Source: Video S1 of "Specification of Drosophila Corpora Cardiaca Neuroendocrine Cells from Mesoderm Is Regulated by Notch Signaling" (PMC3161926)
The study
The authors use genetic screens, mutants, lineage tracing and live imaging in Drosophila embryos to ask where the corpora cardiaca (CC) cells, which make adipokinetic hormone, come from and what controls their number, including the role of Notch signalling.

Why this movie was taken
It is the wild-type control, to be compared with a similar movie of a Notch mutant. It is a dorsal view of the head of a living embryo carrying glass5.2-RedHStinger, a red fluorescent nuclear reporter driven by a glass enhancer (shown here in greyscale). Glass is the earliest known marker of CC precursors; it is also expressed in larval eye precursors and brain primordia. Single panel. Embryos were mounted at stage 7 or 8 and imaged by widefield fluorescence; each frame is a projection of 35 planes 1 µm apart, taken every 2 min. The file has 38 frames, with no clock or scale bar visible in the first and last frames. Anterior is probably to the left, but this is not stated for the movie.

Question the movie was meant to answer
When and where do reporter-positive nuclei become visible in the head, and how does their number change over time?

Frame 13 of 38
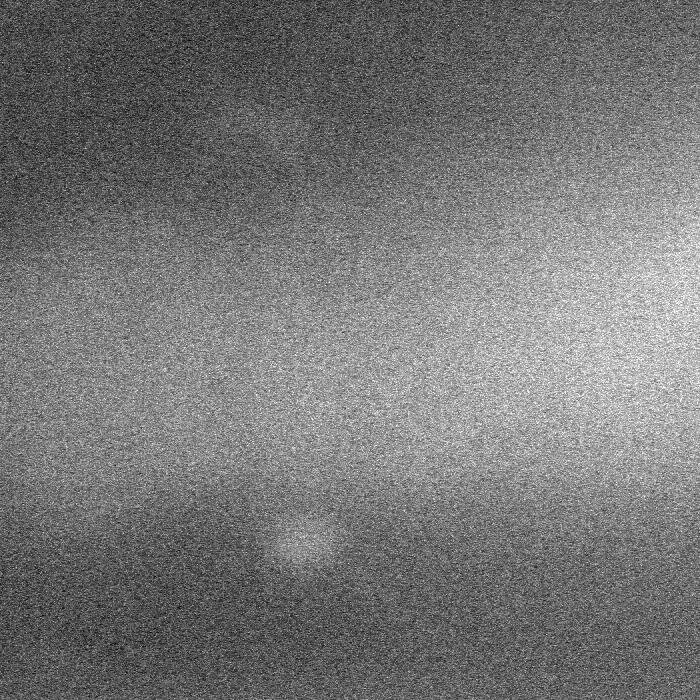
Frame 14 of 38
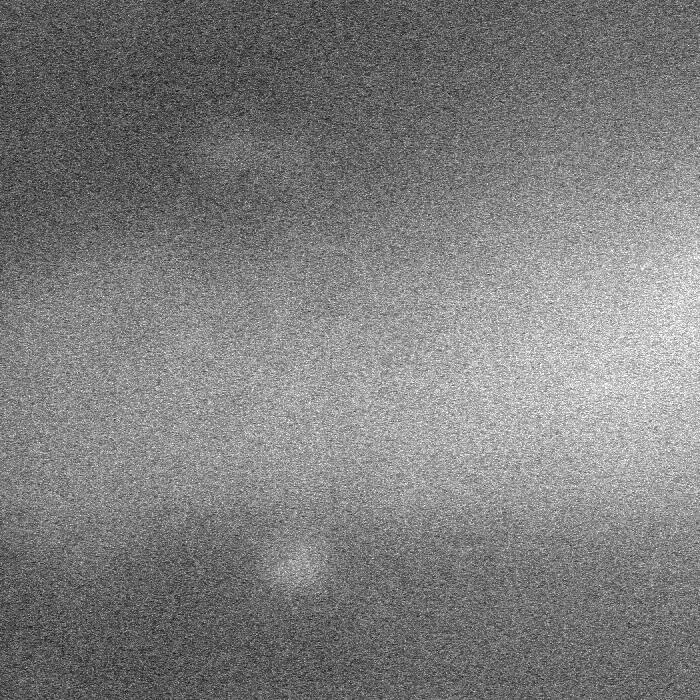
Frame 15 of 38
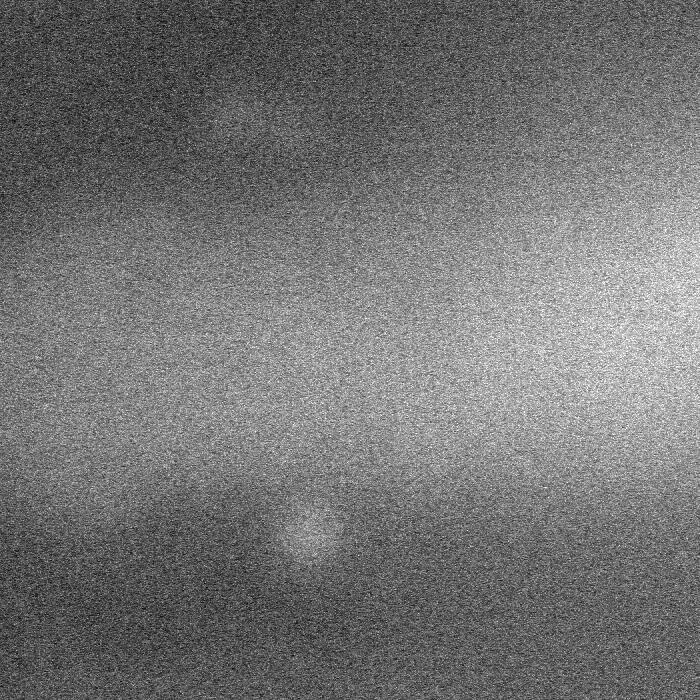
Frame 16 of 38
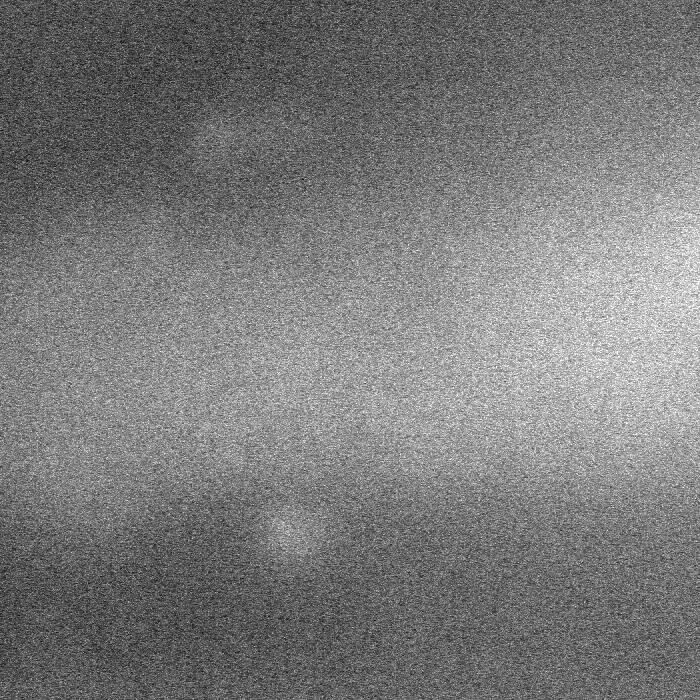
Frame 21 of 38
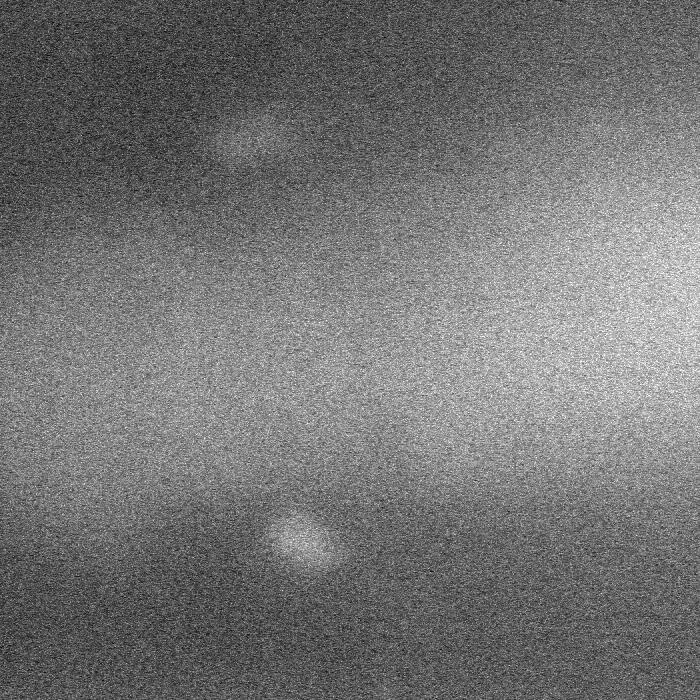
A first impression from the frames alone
The group may have divided at about frames 15-18, well before its two lobes separated at frames 27-28. Frames: at 13-16 the group is a broad disc, rounder and more even at 15. At 17-18 it turns angular and brighter, with an L-shaped or two-part outline in 18. It is an oblique oval at 20-21, rounder at 22-23, then lengthens along the head axis and splits at 27-28. The disc at 15 looks much like the rear haze at 32-38. Inference: reporter could have dispersed in mitosis around 15 and re-entered daughter nuclei at 17-18, which stayed overlapped, turned from oblique to axial, and were resolved only ten frames later. This would explain why no haze precedes the visible split, and it differs from the notes' reading of a division near frame 27. Tilt or two pre-existing nuclei sliding apart remain possible.

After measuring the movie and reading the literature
Hormone-cell nuclei may be paired before visible splitting
In one group of one wild-type fly embryo, the glowing spot that the authors count as a single cell until about 50 minutes already changes from a round disc to a brighter, two-part, tilted shape about 20 minutes before a pair is visible, so two nuclei were probably there earlier than scored, but no division was seen at that time.

The deciding tests cannot be run: there are no raw stacks and no marker of chromatin or nuclear envelope. What follows concerns one group on one side of one wild-type embryo.

The paper counts this group as one precursor until 50 min and two at 60 min. The first reader suspected a division some twenty minutes earlier. The shape change behind that idea is real. The group is slightly long at frames 9-13, nearly round at 14-16, angular and brighter at 17-18, and an oblique bar at 19-20. Peak brightness leaves a plateau near 50 and reaches 72; total signal rises about 29% over a flat background. A two-spot model is favoured in 6 of 6 frames at 17-22, above every ellipse-only simulation, but in only 2 of 4 at 23-26 and not clearly before 17. Its axis swings smoothly into that of the pair that separates at 27-28.

Division at 14-17 is not shown. The disc approaches the narrow end of the later rear haze in width, yet its peak stays at 44-53, whereas simulated dispersal would lower it to about 33. The radial profile at 15-16 matches that at 21-25. Reporter returning to nuclei should conserve signal, not add 29%. Large stage jumps at 14 and 15 may also have rounded those frames.

The published time is not secure either. In the Notch-mutant movie, what I read as mitosis gives broad haze for several frames, followed by small compact nuclei. No such haze precedes the wild-type split at 27, whereas the rear nucleus does become hazy at 32, about ten minutes later. I therefore favour two nuclei by 17-18 (about 70%): overlapping earlier and moving side by side (42%), or a division at 14-17 (28%). One nucleus changing shape and dividing near 27 remains possible (28%).

Other comparisons do not settle it. The mutant's main spot also turns from disc to bar and is often favoured as a doublet without separating; it may be two cells or one long nucleus. The opposite wild-type group gives unstable doublet fits. The 40% signal loss at 26-30 is unexplained.

Fixed stage 11 embryos in the paper include groups of one and of two, without timing. I opened no other paper on these divisions, and five searches found none. The result is a modest, single-case doubt about one published time point.

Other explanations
(1) Two nuclei overlapping in depth or blur earlier, coming side by side at 17-18, about 42%. For: signal rises together with the second, lower-right part. Against: a doublet is not clearly favoured in any of frames 1-16 (maximum 16), though overlap would hide it. (2) Division at 14-17, as the reader proposed, about 28%. For: roundest at 15-16, peak plateau, then abrupt brightening and two parts. Against: peak does not fall as haze would (44-53 against 33-34 injected), the round phase lasts about three frames, and total signal rises rather than being conserved. A brief or mild dispersal is not excluded by width at 15. (3) One nucleus changing shape, dividing at about 24-27 as published, about 28%. For: doublet lost at 23 and 26; disc-to-bar without visible split in Video S2. Against: no haze before 27. (4) Noise or display artefact alone, about 2%: simulations exclude it for 17-22; motion may contribute at 14-15.

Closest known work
PMC3161926 (opened, source): same movie and cells; one precursor scored as dividing at 60 min. Left as new: in 1 group of 1 embryo, a measurable two-part shape at frames 17-22 (32-42 min from file start) before that. No other paper was opened. Other searches on these precursors found no division timing. Results for mitosis searches, such as PMC4331435, PMC10353892 and PMC5374399, were seen as titles and openings only and concern other embryo stages or questions. Refs 9-11 of the source (De Velasco, Wang) did not appear in the searches and were not read, so earlier reports cannot be ruled out.

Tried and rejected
Illumination change at 16-17: background flat, no matching step opposite. Opposite group as a second test: doublet favoured (2lnL over 20) in 10 of 16 frames, but separation wanders 32-66 px and angle is unstable, so it is not independent support. Video S2's bar as a clean single-nucleus control: dropped, because it too is often favoured as a doublet. Aperture concentration: low values at 13, 15, 16 recur at 21-25 and frame 14 is compact, so no dispersal shown. Deconvolution: structure also appears from noise, not used as evidence (a check failed). Pixel-noise skew did not settle projection type. Free-width doublets favoured two parts more strongly but absorb profile shape. Ellipse fits from 27 on and S2 lower-group fits at 33-36 are unreliable (overlap, box limits).

